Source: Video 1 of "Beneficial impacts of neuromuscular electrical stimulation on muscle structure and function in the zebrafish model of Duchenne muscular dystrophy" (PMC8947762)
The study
The authors give dystrophin-deficient (dmd, sapje) zebrafish and wild-type siblings 1-min NMES sessions on three consecutive days, starting at disease onset (2 days post-fertilization in their main line), then follow muscle structure, neuromuscular junctions, swimming and survival. Four paradigms differ in pulse frequency and voltage, from high-frequency/low-voltage (endurance, eNMES) through hypertrophy (hNMES) and strength (sNMES) to lower-frequency/higher-voltage (power, pNMES).

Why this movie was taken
It shows embryos during the different paradigms. It appears to be plain transmitted light, with no fluorescent marker mentioned. The methods place fish, after 4 min in tricaine anaesthetic, with the head toward the positive and the tail toward the negative electrode; the two dark horizontal bars are presumably the electrodes. The caption says paradigms are noted in the video, but no label is visible in the first or last frame. The fish's position differs between these frames. Genotype, exact age, paradigm order, frame interval and scale are not stated.

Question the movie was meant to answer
How, if at all, does the tail move during stimulation, and does the movement differ between paradigms in number or size of bends?

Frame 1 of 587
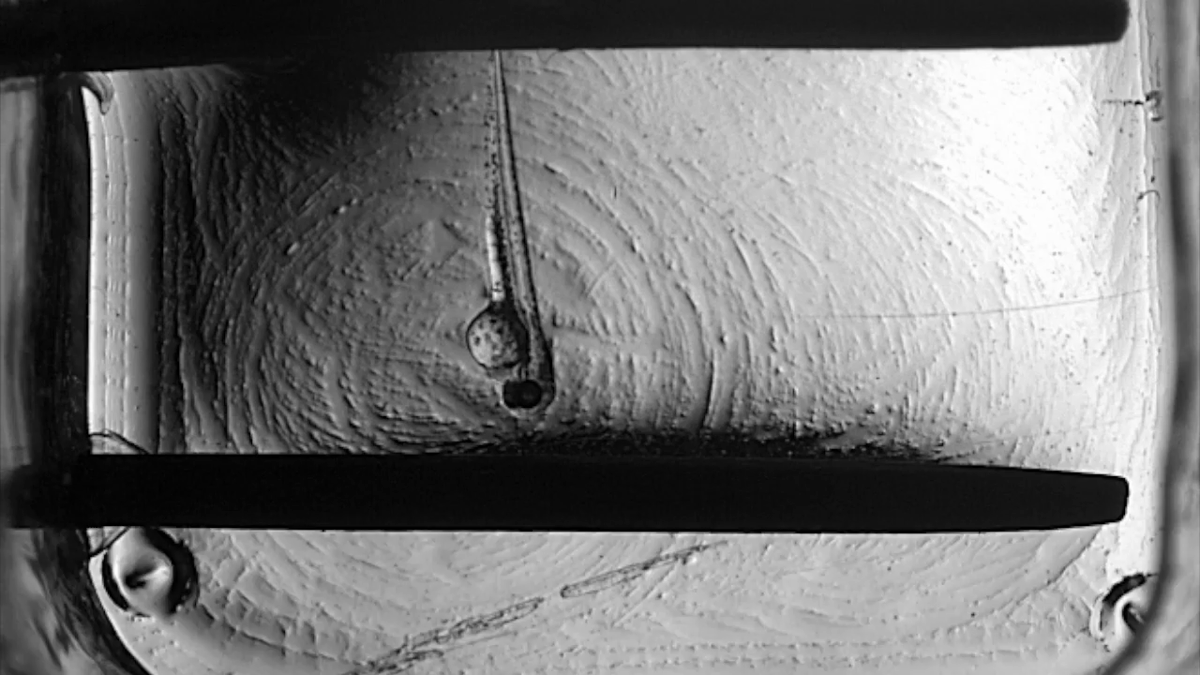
The system is the swimming muscle of a young zebrafish and the nerves that drive it. Trunk and tail muscle is built from repeated blocks, the myotomes, whose fibres anchor at each end to connective-tissue myosepta. Spinal motor neurons release acetylcholine onto these fibres, which depolarize, release calcium and shorten. Contraction on one side bends the tail around the stiff notochord, and alternating sides produce swimming. Dystrophin ties the fibre's actin cytoskeleton through its membrane to the matrix. In sapje mutants that link is missing, and fibres are known to detach or tear under load. The experiment imposes contractions with electrical pulses, asking whether pulse frequency and voltage set how often and how far the tail bends.

Here the muscle appears to be at rest: the fish lies on its side with trunk and tail straight, as expected if left and right tone are balanced and tricaine, which blocks voltage-gated sodium channels, has quieted nerve activity. One frame cannot exclude a moment between twitches. The darkly pigmented eye and large yolk with its extension fit an age near 2 days. The head faces one electrode, presumably the positive, and the tail tip reaches the other, so current should run along the body. Genotype cannot be judged from this view.

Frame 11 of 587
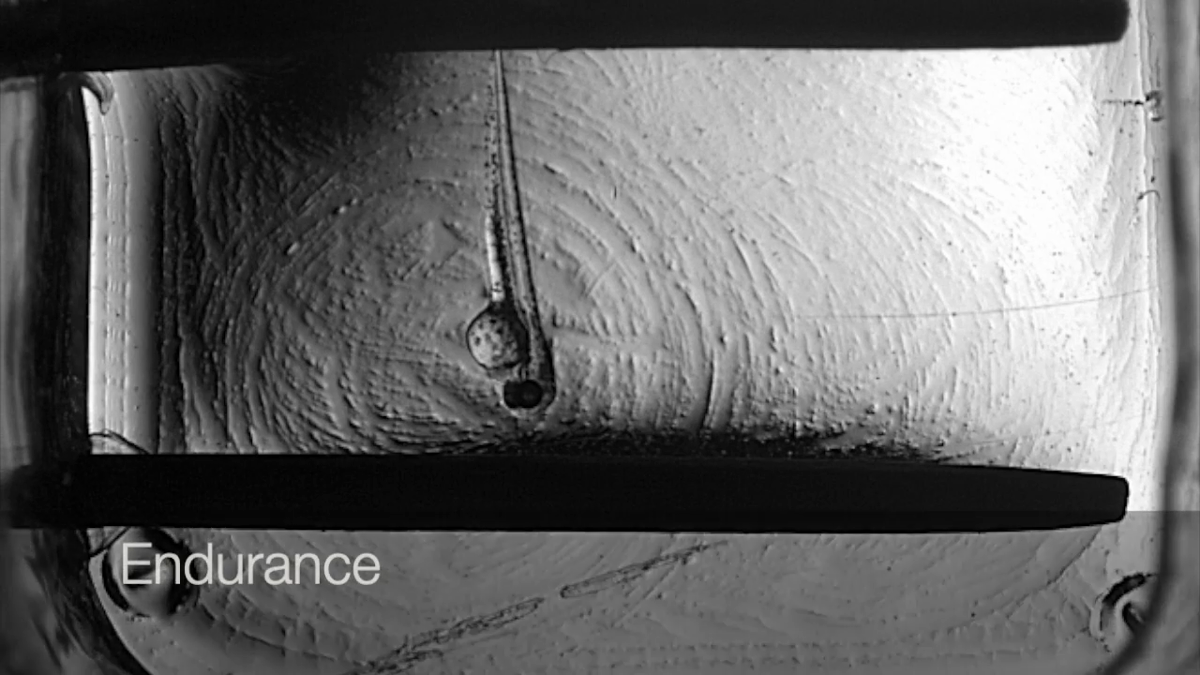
The trunk and tail muscle is close to rest: the body axis stays almost straight, and the only change is a flexure of about 0.3% of body length, in which the trunk and the two ends of the fish shift in opposite directions while the yolk stays put. A small contraction would give that pattern, but a single shift this small could also be the fish settling.

The title now identifies this fish as the endurance (eNMES) case, the high-frequency, low-voltage end of the range. Either the pulses have not started, with tricaine suppressing the fish's own swimming, or they evoke only very small contractions. Tricaine need not abolish an evoked response: in 3-day larvae a standard dose stopped natural movement but not contraction driven directly by field pulses [PMC4121177]. Left and right myotomes contracting equally could also keep the tail straight, but they should shorten or stiffen the body, and no shortening is visible. This interval therefore serves only as a provisional baseline for later bends.

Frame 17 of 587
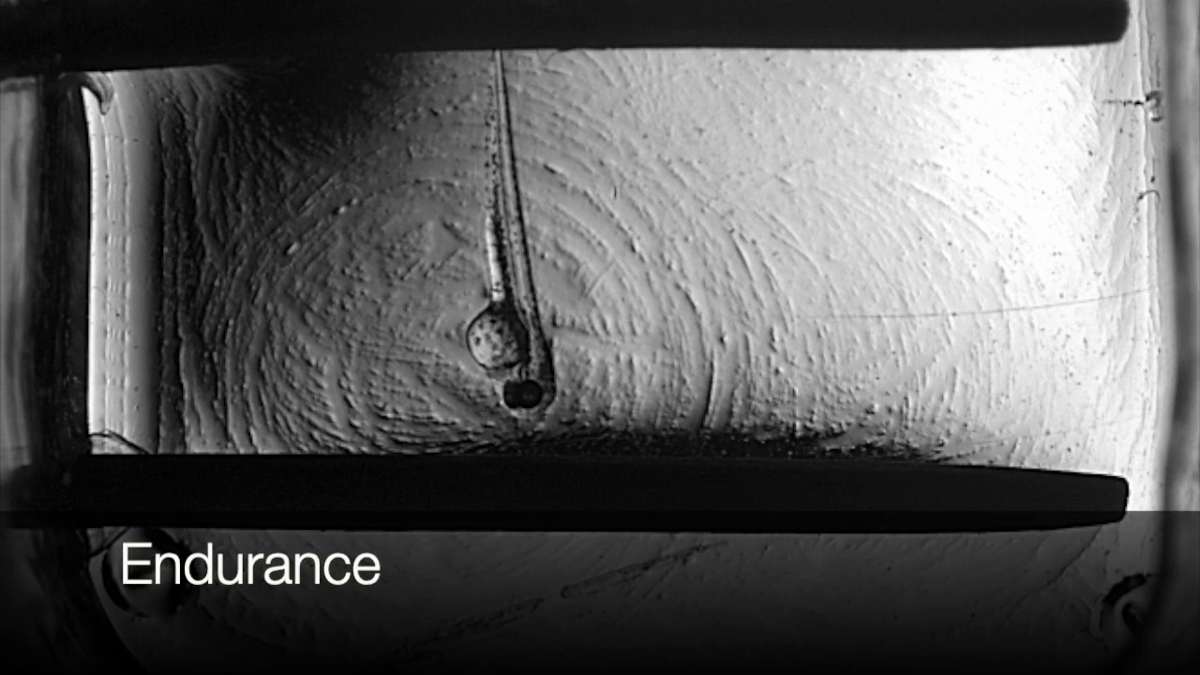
The trunk and tail muscle makes almost no movement here: the body axis stays straight, its length does not change, and the trunk and tail shift by less than 0.1% of body length while the yolk holds its place. Each recorded image is held for about six movie frames, so this interval contains only two separate views of the fish, and a brief twitch between them cannot be excluded.

A fast pulse train that reached threshold should give either repeated twitches or, if the pulses come faster than the fibres can relax, a sustained fused contraction. Neither a clear bend nor a held shortening appears. Stimulation may not have begun, or may be driving contractions too small to bend the tail visibly. The interval is too short to separate these.

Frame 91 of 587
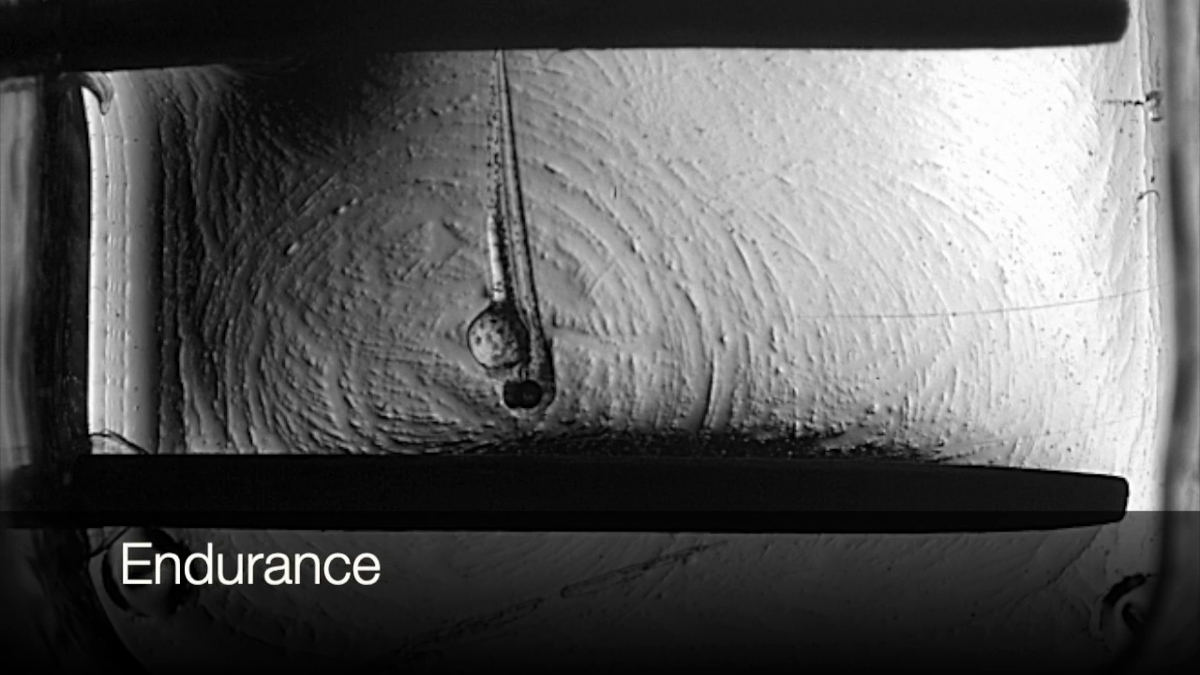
The trunk and tail muscle flexes very slightly and then recovers. At frames 30 to 35 the mid-trunk arches dorsally while the head and tail tip move toward the yolk side, a bend of about half a percent of body length, and the next image reverses it. The yolk and the dish floor do not move. Opposite motion of trunk and ends, undone at once, fits a tiny brief contraction with elastic recoil better than drift, which would not curve the body. Still smaller shifts follow, and the tail tip settles gradually by about 0.6% of body length toward the dorsal side.

No contraction of one side is held, and nothing like a swimming bend appears. If pulses are on, low voltage probably activates few fibres, or activates left and right almost equally. Tricaine is a less likely reason for the weakness, since in 3-day larvae it spared directly evoked muscle contraction [PMC4121177]. The pulses are not visible, so a small spontaneous movement remains possible.

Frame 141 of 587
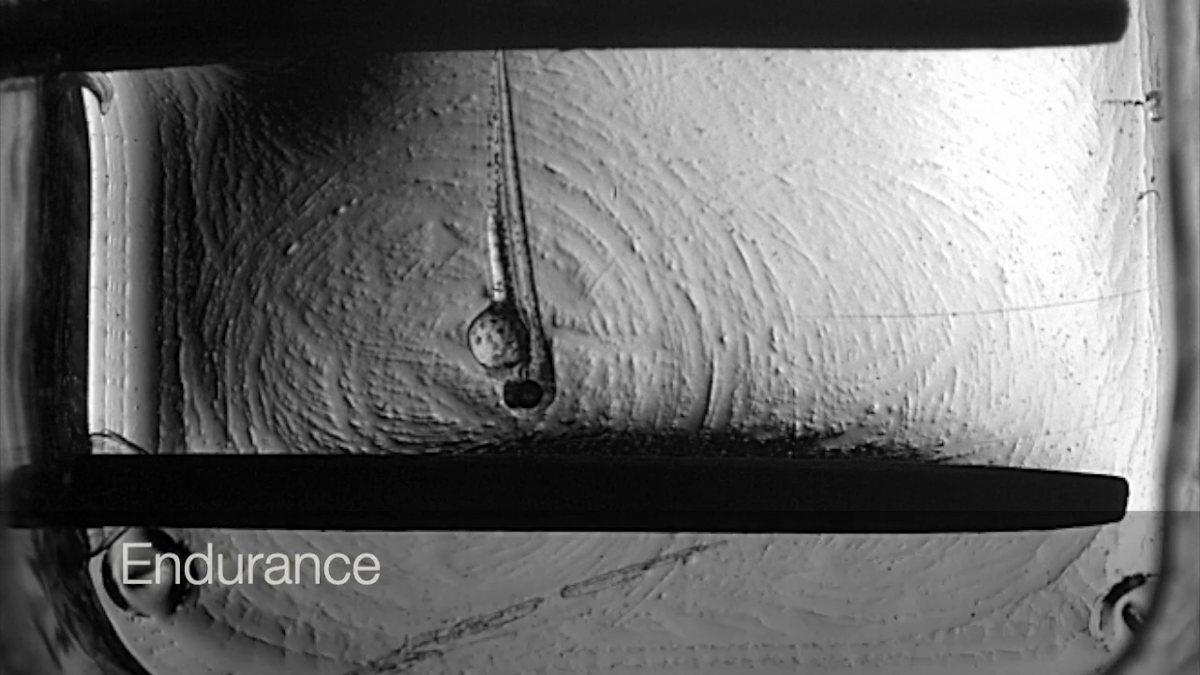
The trunk and tail muscle is almost quiet. One flexure of about 0.3% of body length appears near frame 102, with the tail tip moving dorsally as the trunk shifts toward the yolk side, and it partly reverses in the next image. After that the body axis holds to within about a tenth of a percent of its length. No larger bend, held contraction or shortening appears.

This flexure runs in the opposite sense to the earlier one. If both are contractions, the side that dominates changes, as might happen when left and right fibres are driven almost equally and weakly. Settling of the fish could also contribute at this size.

The endurance title is now fading without a visible bend. If pulses are on, they shorten fibres too little or too evenly to move the tail. A larger twitch falling between recorded images remains possible.

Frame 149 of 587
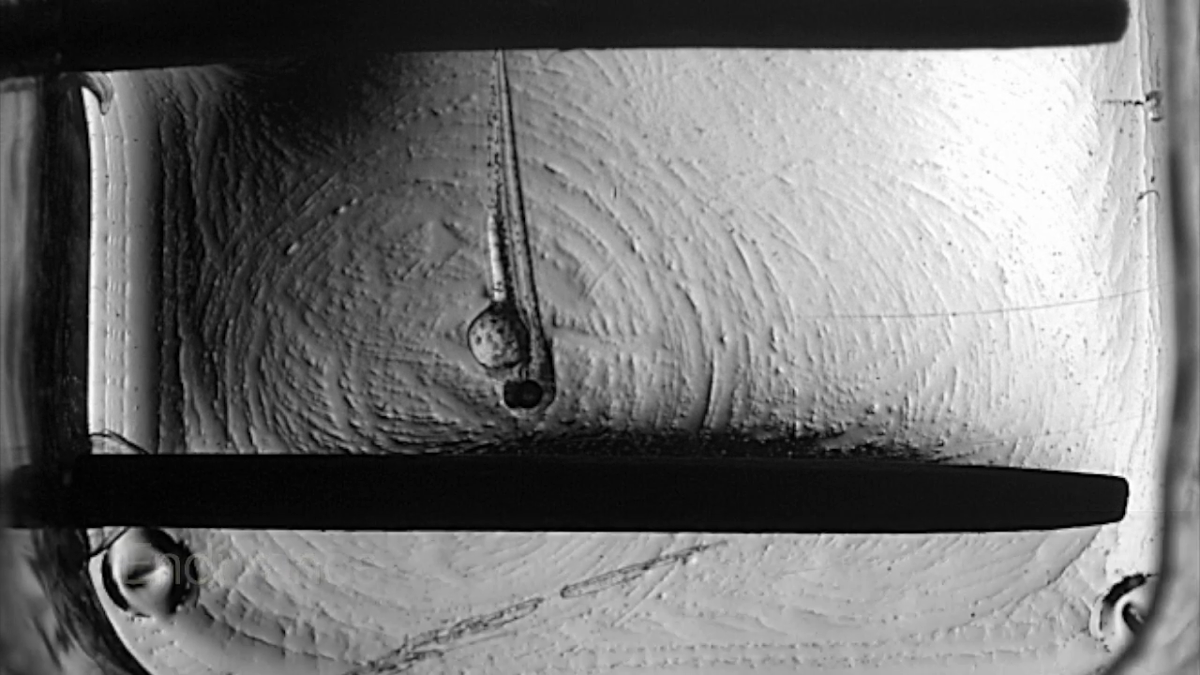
The trunk and tail muscle is quiet here: the tail stays straight and the head and yolk stay in place, with shifts below a tenth of a percent of body length. The interval holds only two separate views, so it excludes a bend held through them but not a brief twitch in between.

The endurance title has almost gone without any larger movement starting. The very small flexures seen earlier have not returned, so the fish may simply have settled, or the pulses may be producing contractions too weak to detect. If high-frequency pulses were fusing a strong one-sided contraction, the tail should be held bent, and it is not.

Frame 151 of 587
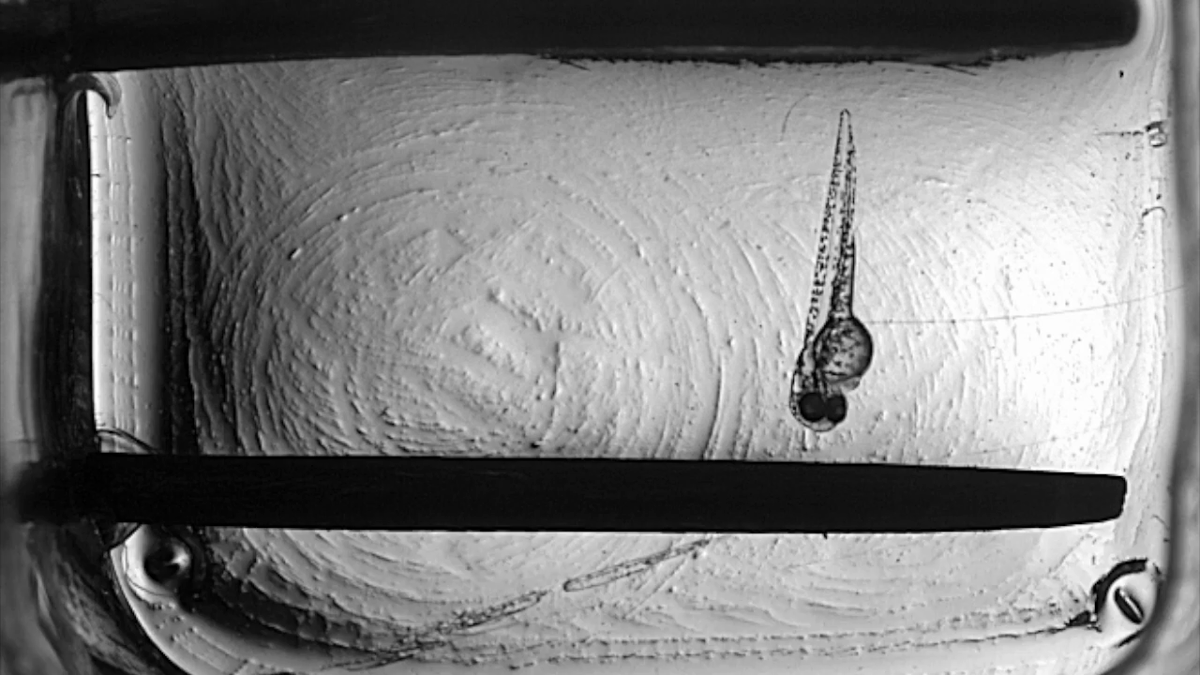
The trunk and tail muscle did not make this jump. The movie cuts to a new recording, in which a fish, probably a different one, lies elsewhere between the electrodes with its yolk on the other side. Its tail is straight, so its myotomes appear relaxed. Both eyes show, meaning it lies rolled partly off its side, so left-right bends will be seen obliquely and may look smaller than they are.

The endurance title faded out just as its recording ended, so the whole of that recording was probably the eNMES example. It contained flexures of at most about half a percent of body length, and no bend obvious to the eye. Low-voltage pulses may recruit too few fibres, or fibres on both sides too evenly, to bend the tail, though brief twitches between recorded images remain possible.

No new title is visible, so the paradigm is unknown. This straight posture is the baseline for the new recording.

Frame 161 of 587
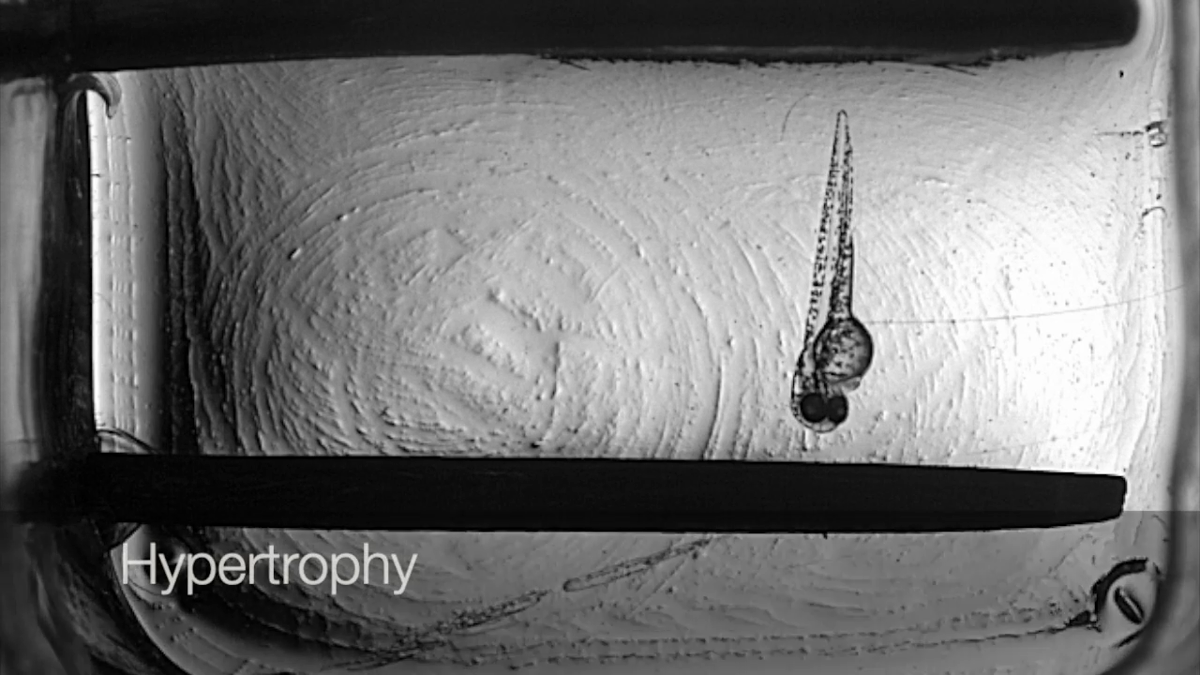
The trunk and tail muscle of this fish produces at most a very small response. The far tail first shifts dorsally, then the rest of the tail and trunk follow, about 0.9% of body length at the tip in two steps, while the yolk stays put and the head moves slightly the other way. A first shift limited to the tail is what a weak contraction of a few posterior myotomes would give, since the tail is thin and light and the yolk-laden front is heavy. The second step looks more like the fish pivoting about its yolk. Neither has reversed, so passive settling could explain both, and I treat this as a possible twitch only.

The title now identifies this recording as hypertrophy (hNMES), which lies next to endurance in the range, with lower frequency and higher voltage. Higher voltage should probably activate more fibres, and slower pulses leave more time to relax, so separate tail bends become more likely than in eNMES. None is clear yet.

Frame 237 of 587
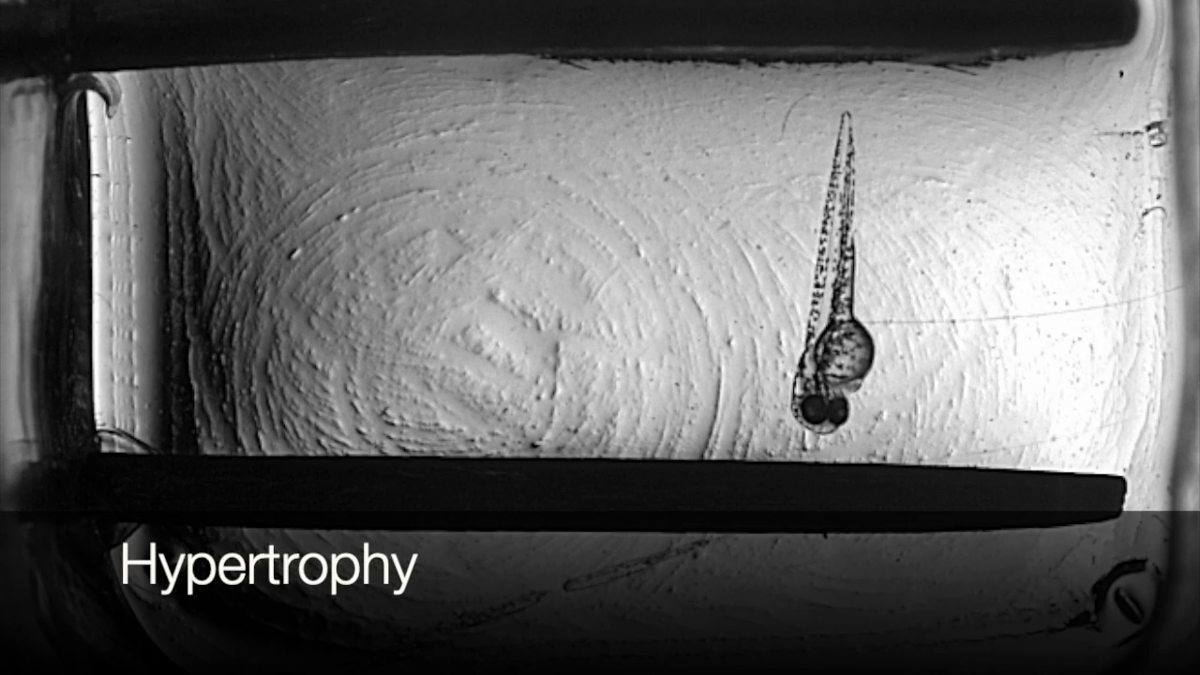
The hNMES fish's trunk and tail muscle now contracts visibly. At frames 165 to 170 the mid-body bows toward the yolk side by about 1.5% of body length, while the blurred tail end and the head move dorsally and the yolk stays put. The bow is largely undone by the next image, at frame 171. Opposite motion of trunk and ends with quick recovery fits a brief contraction pulling on the dorsal side of this rolled fish, followed by elastic recoil of the notochord and skin.

Smaller movements continue. The tail outline softens slightly again near frames 177, 201 and 231, and the resting line steps by up to 1% of body length, most clearly in the last image, where the trunk moves back toward the yolk side. The fish also creeps toward the head-side electrode by a little over half a percent of its length, perhaps nudged by these movements.

The bends are small but larger and more frequent than anything in eNMES, as expected if higher voltage activates more fibres. Pulses are not visible, and each recorded image lasts about six movie frames, so the true twitch rate may be higher. No contraction is held.

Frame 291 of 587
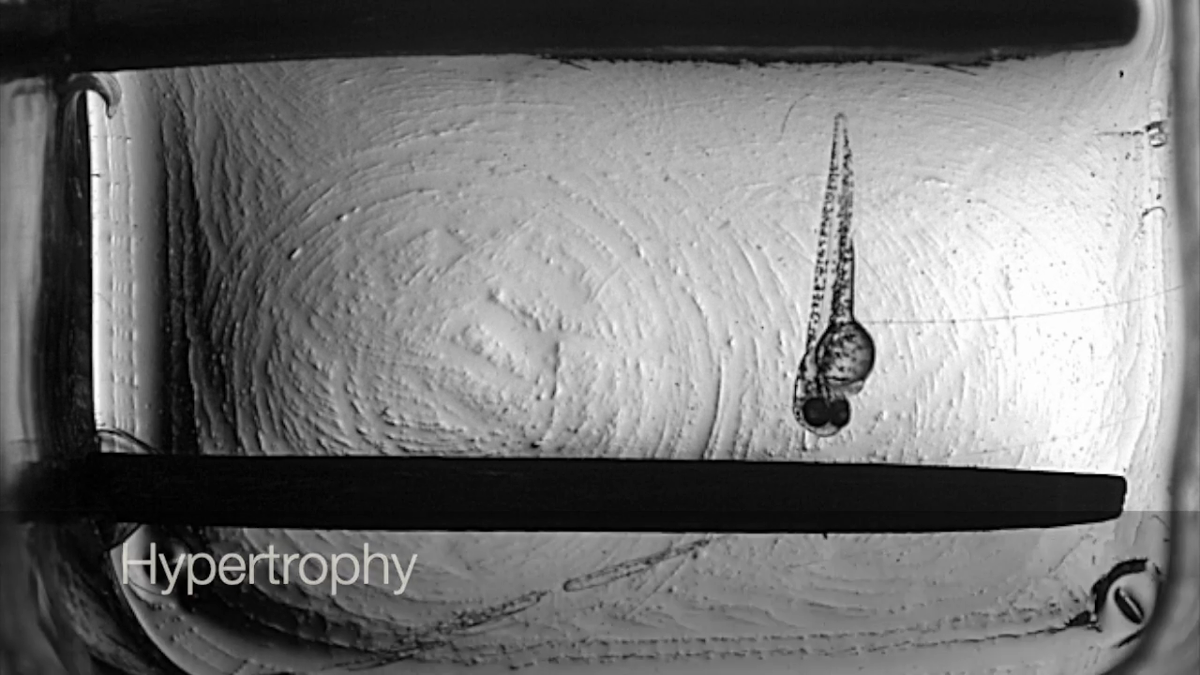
The hNMES fish's trunk and tail muscle keeps moving the body in small steps, and twitches again. The tail first swings further toward the yolk side, then back dorsally near frame 255, each by less than 1% of body length. At frames 279 to 284 the trunk and tail are smeared while the yolk stays sharp, the trunk shifting dorsally by about 0.9% of body length, and by frame 285 they are sharp again. A smear confined to the muscular axis, gone within one image, fits a brief twitch and full relaxation. This one bends the opposite way from the first, so different fibres, perhaps on opposite sides, dominate at different times.

The fish also creeps another 0.7% of its length toward the head-side electrode. Many slightly unequal twitches could drive this creep, and drift may add to it.

The title is fading, as it did just before the endurance recording ended. On this evidence hNMES evokes brief, low-amplitude contractions, and no contraction is held.

